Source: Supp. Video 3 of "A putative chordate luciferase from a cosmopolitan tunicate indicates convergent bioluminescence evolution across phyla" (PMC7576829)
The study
The authors collect pyrosomes, which are colonial pelagic tunicates, off Brazil and Canada and investigate the biochemistry of their light production using transcriptomes, protein expression and antibody staining.

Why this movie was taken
It documents the living animal's light. It shows a Pyrosoma atlanticum colony, made of many zooids, each with two light-producing regions beside its intake siphon. In Brazil, colonies were brought into a dark aquarium room soon after collection and stimulated mechanically or with a photographic strobe; this movie is thought to show the light-stimulated case. Filmed in colour, apparently as a single view, with a Sony A7s II camera. No dye or genetic marker is described: the image may show reflected external light or the animal's own light. No clock or scale bar is visible in the frames supplied; frame interval and magnification are not given.

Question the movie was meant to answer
How does light output from the colony behave over time and across its surface around a light stimulus?

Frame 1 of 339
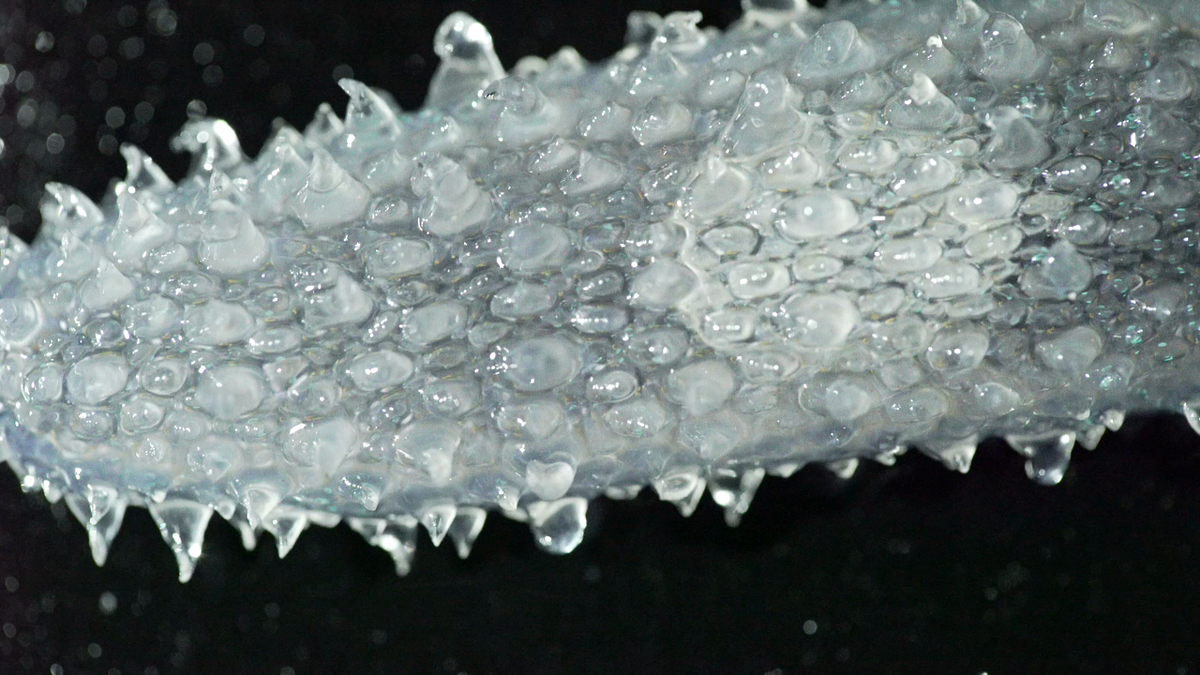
This is a Pyrosoma atlanticum colony: many small zooids embedded in a shared gelatinous tunic, forming a hollow tube. In pyrosomes generally, each zooid draws water in through an outward-facing oral siphon, its cilia drive the water across a mucus-lined branchial basket that traps food, and the water leaves into the common cavity, whose outflow propels the colony. The crowded rounded domes are probably zooid ends and tunic swellings, and the pointed projections along the margins are tunic processes.

Two light organs flank each oral siphon. Earlier work found that a disturbed zooid stops its cilia and glows, and that no connecting tissue carries the signal between zooids; instead, each can respond to its neighbours' light, so a glow can spread across the colony. Whether symbiotic bacteria or the animal's own luciferase makes that light is debated [PMC9723572]. Here the test is probably how an external light triggers emission, and how that emission spreads and fades.

At this moment the colony appears intact and some zooids may already be glowing. External light dominates and puts neutral glints on the domes, but at the end the lamp lights least, small tinted ovals lie in close, similarly oriented pairs, as light organs would. The paler central patch is probably uneven lighting or tissue opacity and shows no clear pairs. Siphon pumping cannot be judged from one frame.

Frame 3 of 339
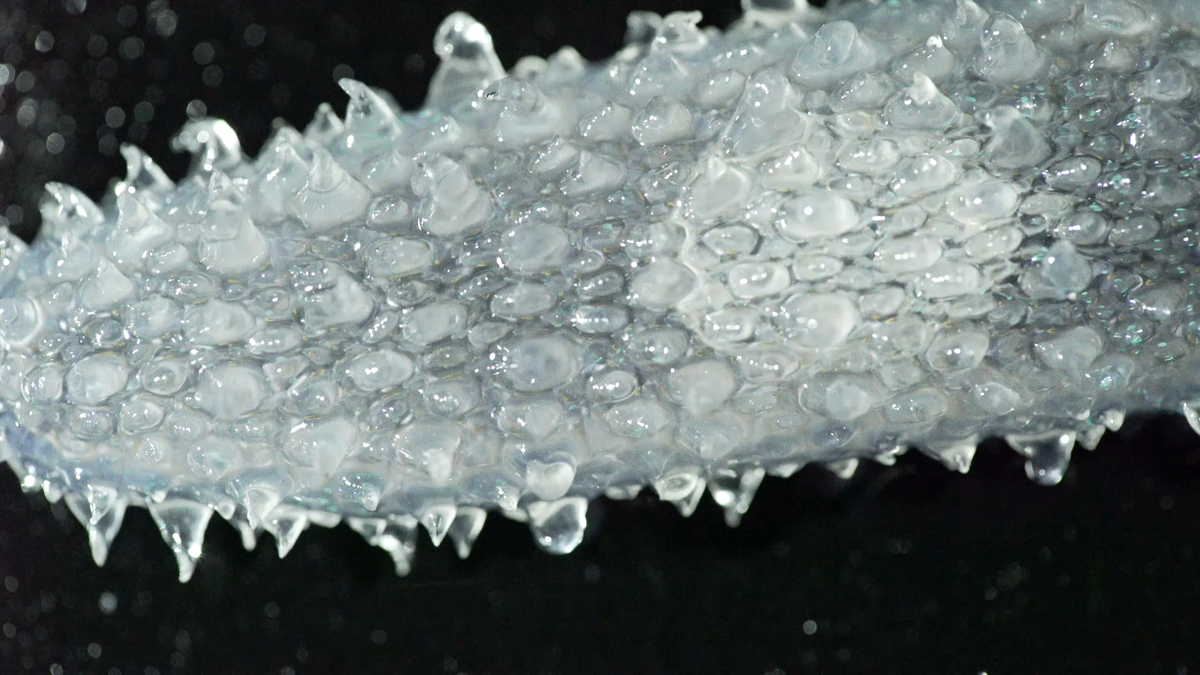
The colony shows no new luminous response over these three frames: no zooid group switches on, and no glow front spreads between neighbours. Tissue and drifting particles brighten together by a few percent, so this is the lamp or the exposure rising, not the animal. The tunic and its projections hold their shape, so there is no sign of the colony contracting, though ciliary beating could not be resolved at this scale.

Many zooids at the end the lamp lights least carry small, distinctly tinted ovals, often in close pairs, that differ from the neutral lamp glints on the domes. Their size and pairing suit light organs beside the oral siphons, and the tint fits the blue-green emission known for this species. Their tinted excess stays nearly constant while lamp-lit tissue around them brightens, as expected if the zooids make this light themselves; reflected lamp light should have risen too. Those zooids were therefore probably already glowing when the movie began.

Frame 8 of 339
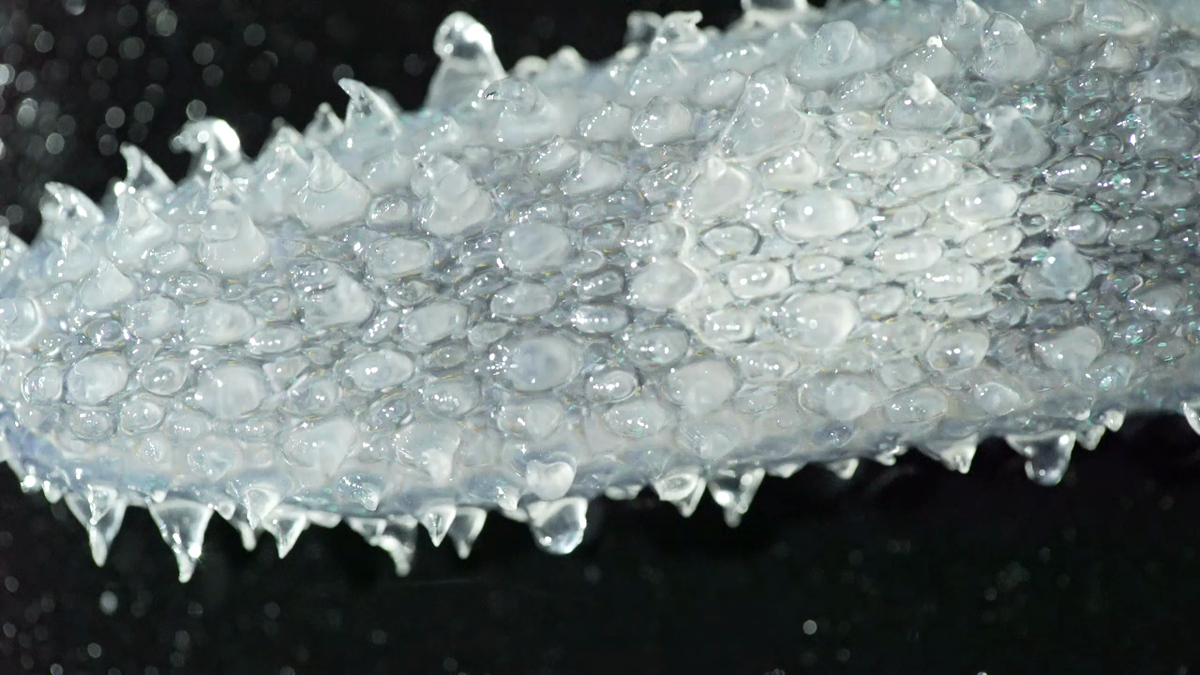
The colony still shows no clear luminous response: no zooid group switches on, and no glow passes from neighbour to neighbour. The small tinted ovals at the less strongly lit end keep their places and, within a few percent, their own light, while tissue around them brightens slightly further with the lamp. That steadiness under a rising lamp fits a sustained glow already under way better than lamp light refracted or reflected by fixed tissue.

The tunic processes hold their shape, with no visible contraction. This brief calm does not mean the zooids are unresponsive. Earlier work describes pyrosome light as a slow glow lasting seconds, and at ordinary video rates these five frames would cover only a fraction of a second, probably too little for a light-triggered response to build and recruit neighbours.

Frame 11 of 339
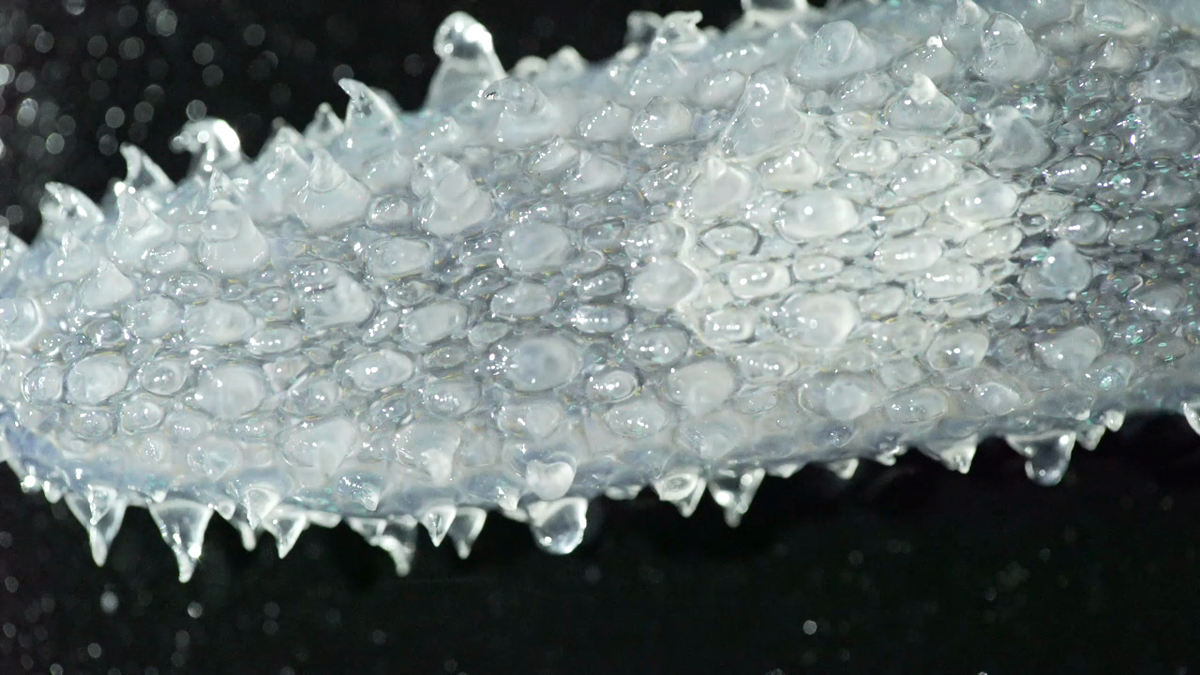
The colony remains at its earlier baseline: no further zooid lights up, no glow passes between neighbours, and the domes and tunic processes neither shift nor contract. Whatever stimulus it may have received, no recruitment of light organs is visible over these three frames.

Two kinds of tinted mark can be told apart. The cool ones are short ovals, often paired side by side in one common orientation; they are clearest at the less strongly lit end but also occur farther along the colony, and they keep a constant tint. They fit light organs holding a steady glow. The warm ones are small irregular arcs and flecks between the domes, probably pigmented zooid tissue such as gut seen through the clear tunic, or lamp light split at curved edges. Light organs should share one blue-green emission, so the warm marks are not evidence of luminescence, but they do not count against the cool pairs either.

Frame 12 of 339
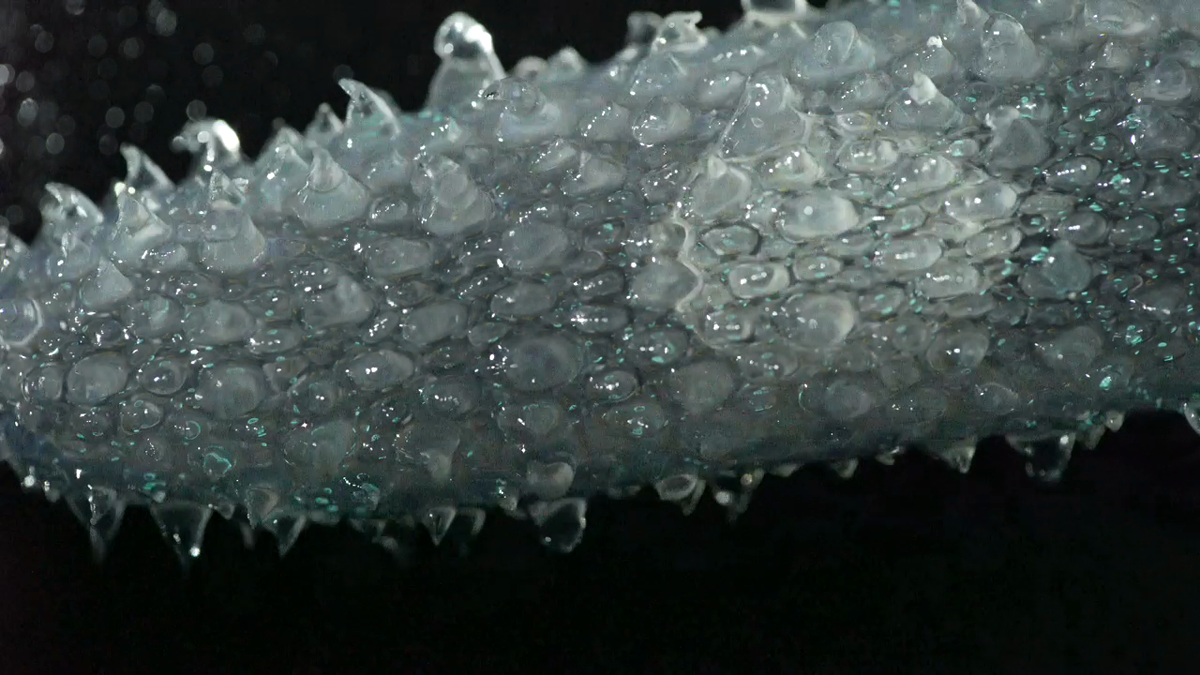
The zooids are making their own light, with small sources carrying the species' characteristic emission tint standing out over much of the colony. Within one frame the external light falls sharply, so tunic and processes darken, yet these spots persist while the warm flecks between domes fade with the lamp. That selective persistence identifies luminous light organs, many of them paired.

The same spots were already visible in the same places under the lamp, so many zooids were glowing beforehand. Their sudden prominence is unmasking; it does not show that the light-off triggered emission or that a wave spread. The lower margin is darkest only because the lamp went out while the camera was still reading the frame from top to bottom, so the clearer organs there were not activated first. Fewer spots show in the still-lit central patch, where residual glare could hide them. Curved tinted outlines on some domes are probably organ light bent or reflected by the clear tunic, so not every spot is a separate organ.

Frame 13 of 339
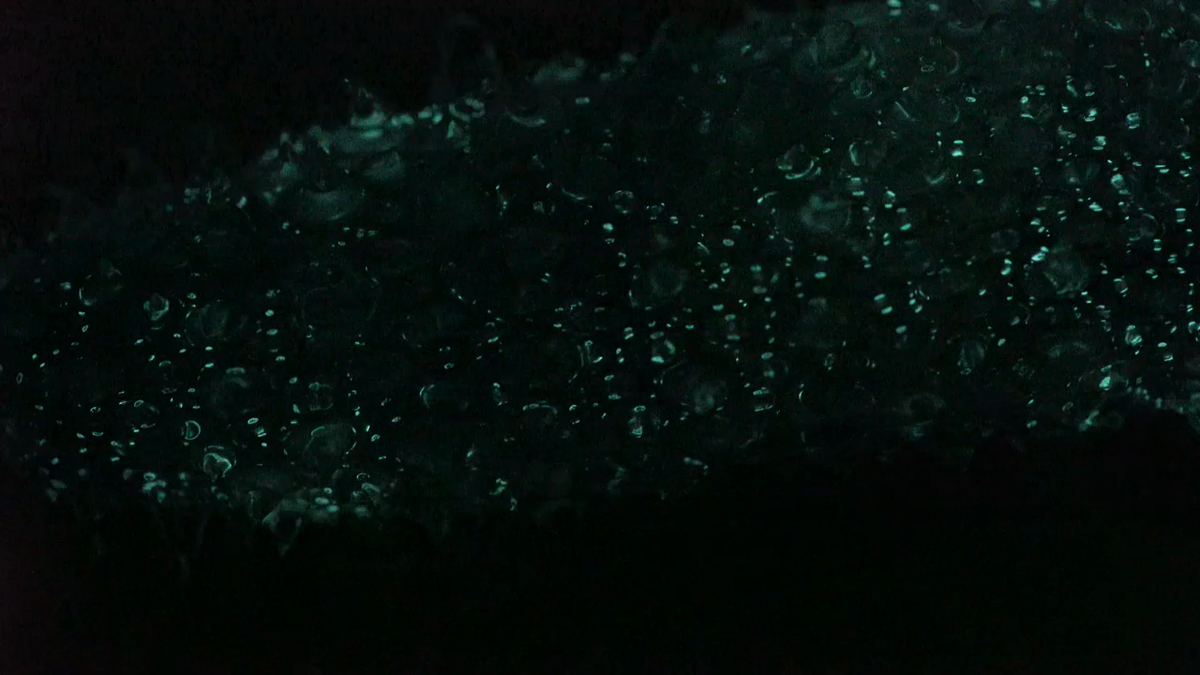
The colony is now seen by its own light: with the external light gone, hundreds of small sources remain, so the zooids are emitting. Many sources form close pairs of short ovals, as expected for the two light organs flanking each oral siphon, and the pairs lie in roughly the same orientation. The domes and tunic processes are nearly dark. Faint halos and curved outlines on some domes, and the hazier glow at the margins, are probably organ light scattered or guided by the clear tunic.

Pairs now also stand out within the formerly bright central patch, several exactly where faint spots lay one frame earlier, so glare was hiding active organs there. The change is therefore mostly unmasking, not a new wave of recruitment. Emission is widespread but uneven: organs are denser and brighter toward the end the lamp lit least (the denser end), fewer toward the opposite, sparser end, and scarce in parts of the middle. Differing activity, zooid orientation or overlying tissue could explain this. Whether the stimulus started this glow, and when, cannot be read here.

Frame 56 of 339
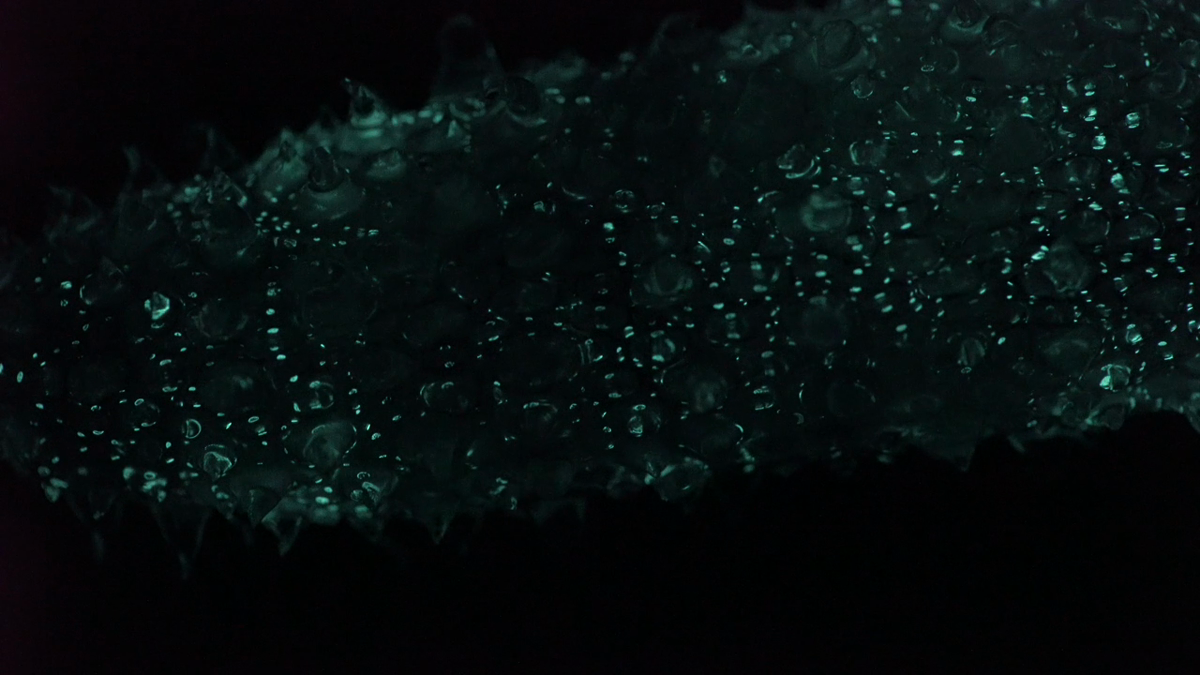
The colony's light output first holds nearly level in the dark, then from about frame 30 truly rises, and summed organ light ends about 30% higher. Nearly half of the organs brighten clearly while fewer than a tenth dim, and the gain is largest at the sparser end. There, one dome's light fades to a faint remnant, then returns stronger than before, while a row of organs dips and recovers above its starting level and a cluster near the upper margin brightens. Many organs elsewhere change little, so a camera exposure shift cannot explain the pattern, and the fixed domes argue against rotation or contraction. The clear tunic and its processes become more visible, probably lit by the zooids' own scattered light.

This gradual, staggered rise fits each zooid controlling its own organs, with slow activation of light chemistry. It could be a delayed response to the earlier light, a response to its removal, or recruitment by neighbours' glow. Close neighbours tend to brighten at similar times, but no front travels along the colony, so neighbour-to-neighbour spread is possible but not shown.

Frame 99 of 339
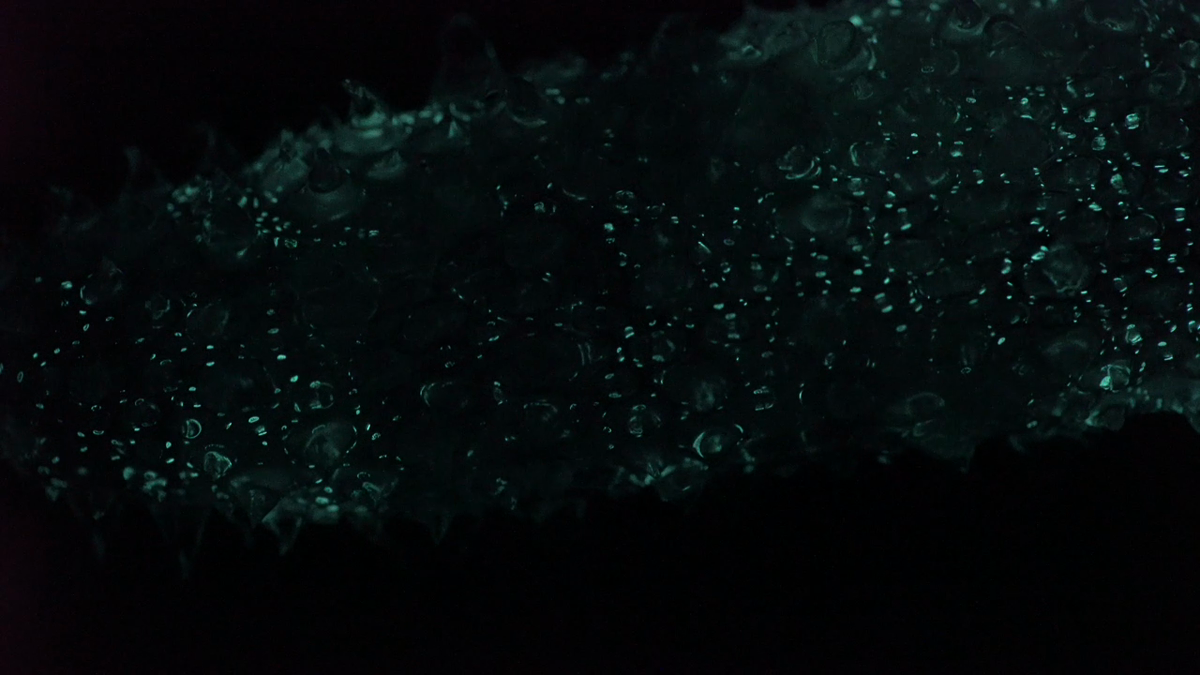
The colony reaches its peak about ten frames into this interval and then dims as many zooids reduce their emission, gradually and at different times, so that summed organ light ends about a fifth below the peak. Toward the sparser end, the dome that had re-brightened stays bright at first, then fades steadily until almost dark. In the nearby row of organs the upper members fade much more than the lower ones, while many pairs below keep glowing. Several dozen organs brighten against the trend, among them one dome near the lower margin midway along. Because the domes stay in place and emission changes in opposite directions, a camera exposure shift or rotation is a poor explanation. The tunic and its processes dim too, as expected if they were lit mainly by scattered organ light.

This fits local control of a slowly decaying glow. Zooids may be shutting the reaction down, or their organs may be running short of reactants or oxygen; the frames cannot separate these. No front of darkening crosses the colony, so neighbours do not appear to switch off in sequence.

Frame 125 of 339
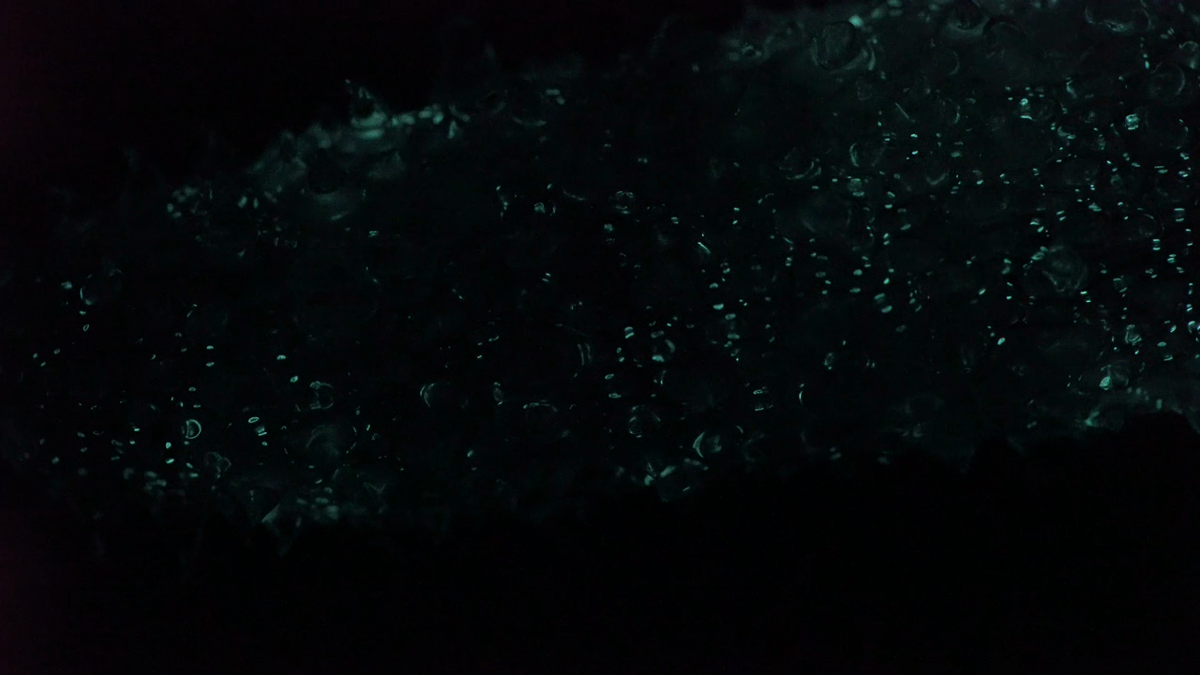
The colony keeps dimming as more zooids lower their light output, and summed organ light falls by about a third. The decline is selective. Toward the sparser end, the cluster of organs below the upper margin fades almost to nothing, and an irregular dome near the lower margin loses light steadily. A neighbouring ringed dome holds its level, and some pairs beside it stay comparatively bright. At the denser end many pairs also persist, although the diffuse glow of the tunic around them weakens, as expected when fewer organs feed it scattered light. Activation has not ceased: late in the interval a few organs around one dome midway along brighten again, as do several scattered at the denser end.

Because the domes stay in place, differing emission decay among zooids explains this better than movement. They may have been activated at different times, or may differ in how quickly their light chemistry shuts down. Zooids darken even beside glowing neighbours, so that remaining light is evidently not enough to keep them lit. It may be below their trigger threshold, or the fading zooids may be temporarily unresponsive; the frames cannot distinguish these.

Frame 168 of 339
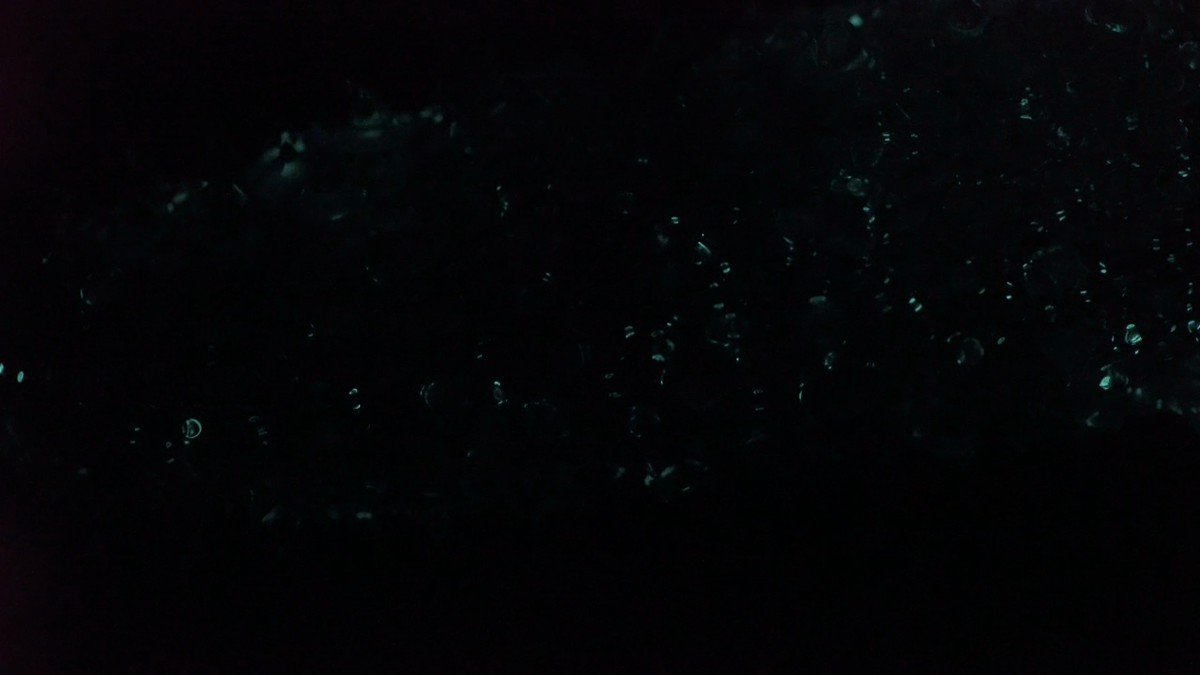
Most zooids keep shutting down their light, but a few dozen organs rise again, so the colony is not simply running down together. The number of lit sources falls by more than half. At the denser end many organ pairs fade steadily until only scattered ones remain, and the tunic's diffuse glow almost disappears with them. Against that decline, a close pair at the extreme sparser end, which had glowed earlier and gone dark by the start of this interval, relights in the second half and becomes one of the brightest sources. A dome near the lower margin toward the denser end recovers late, two sources beside that margin strengthen, and a few spots along the upper margin gain.

The two spots of the pair rise together, as expected if one zooid drives both its light organs. Regaining its earlier brightness, this zooid had not exhausted its light chemistry when it first went dark. Because surrounding domes stay in place, movement or an exposure shift explains this poorly. The late activations are scattered and the colony is dimming, so spontaneous or delayed firing by individual zooids seems likelier than a spreading wave, although light from neighbours outside the view could have triggered some.

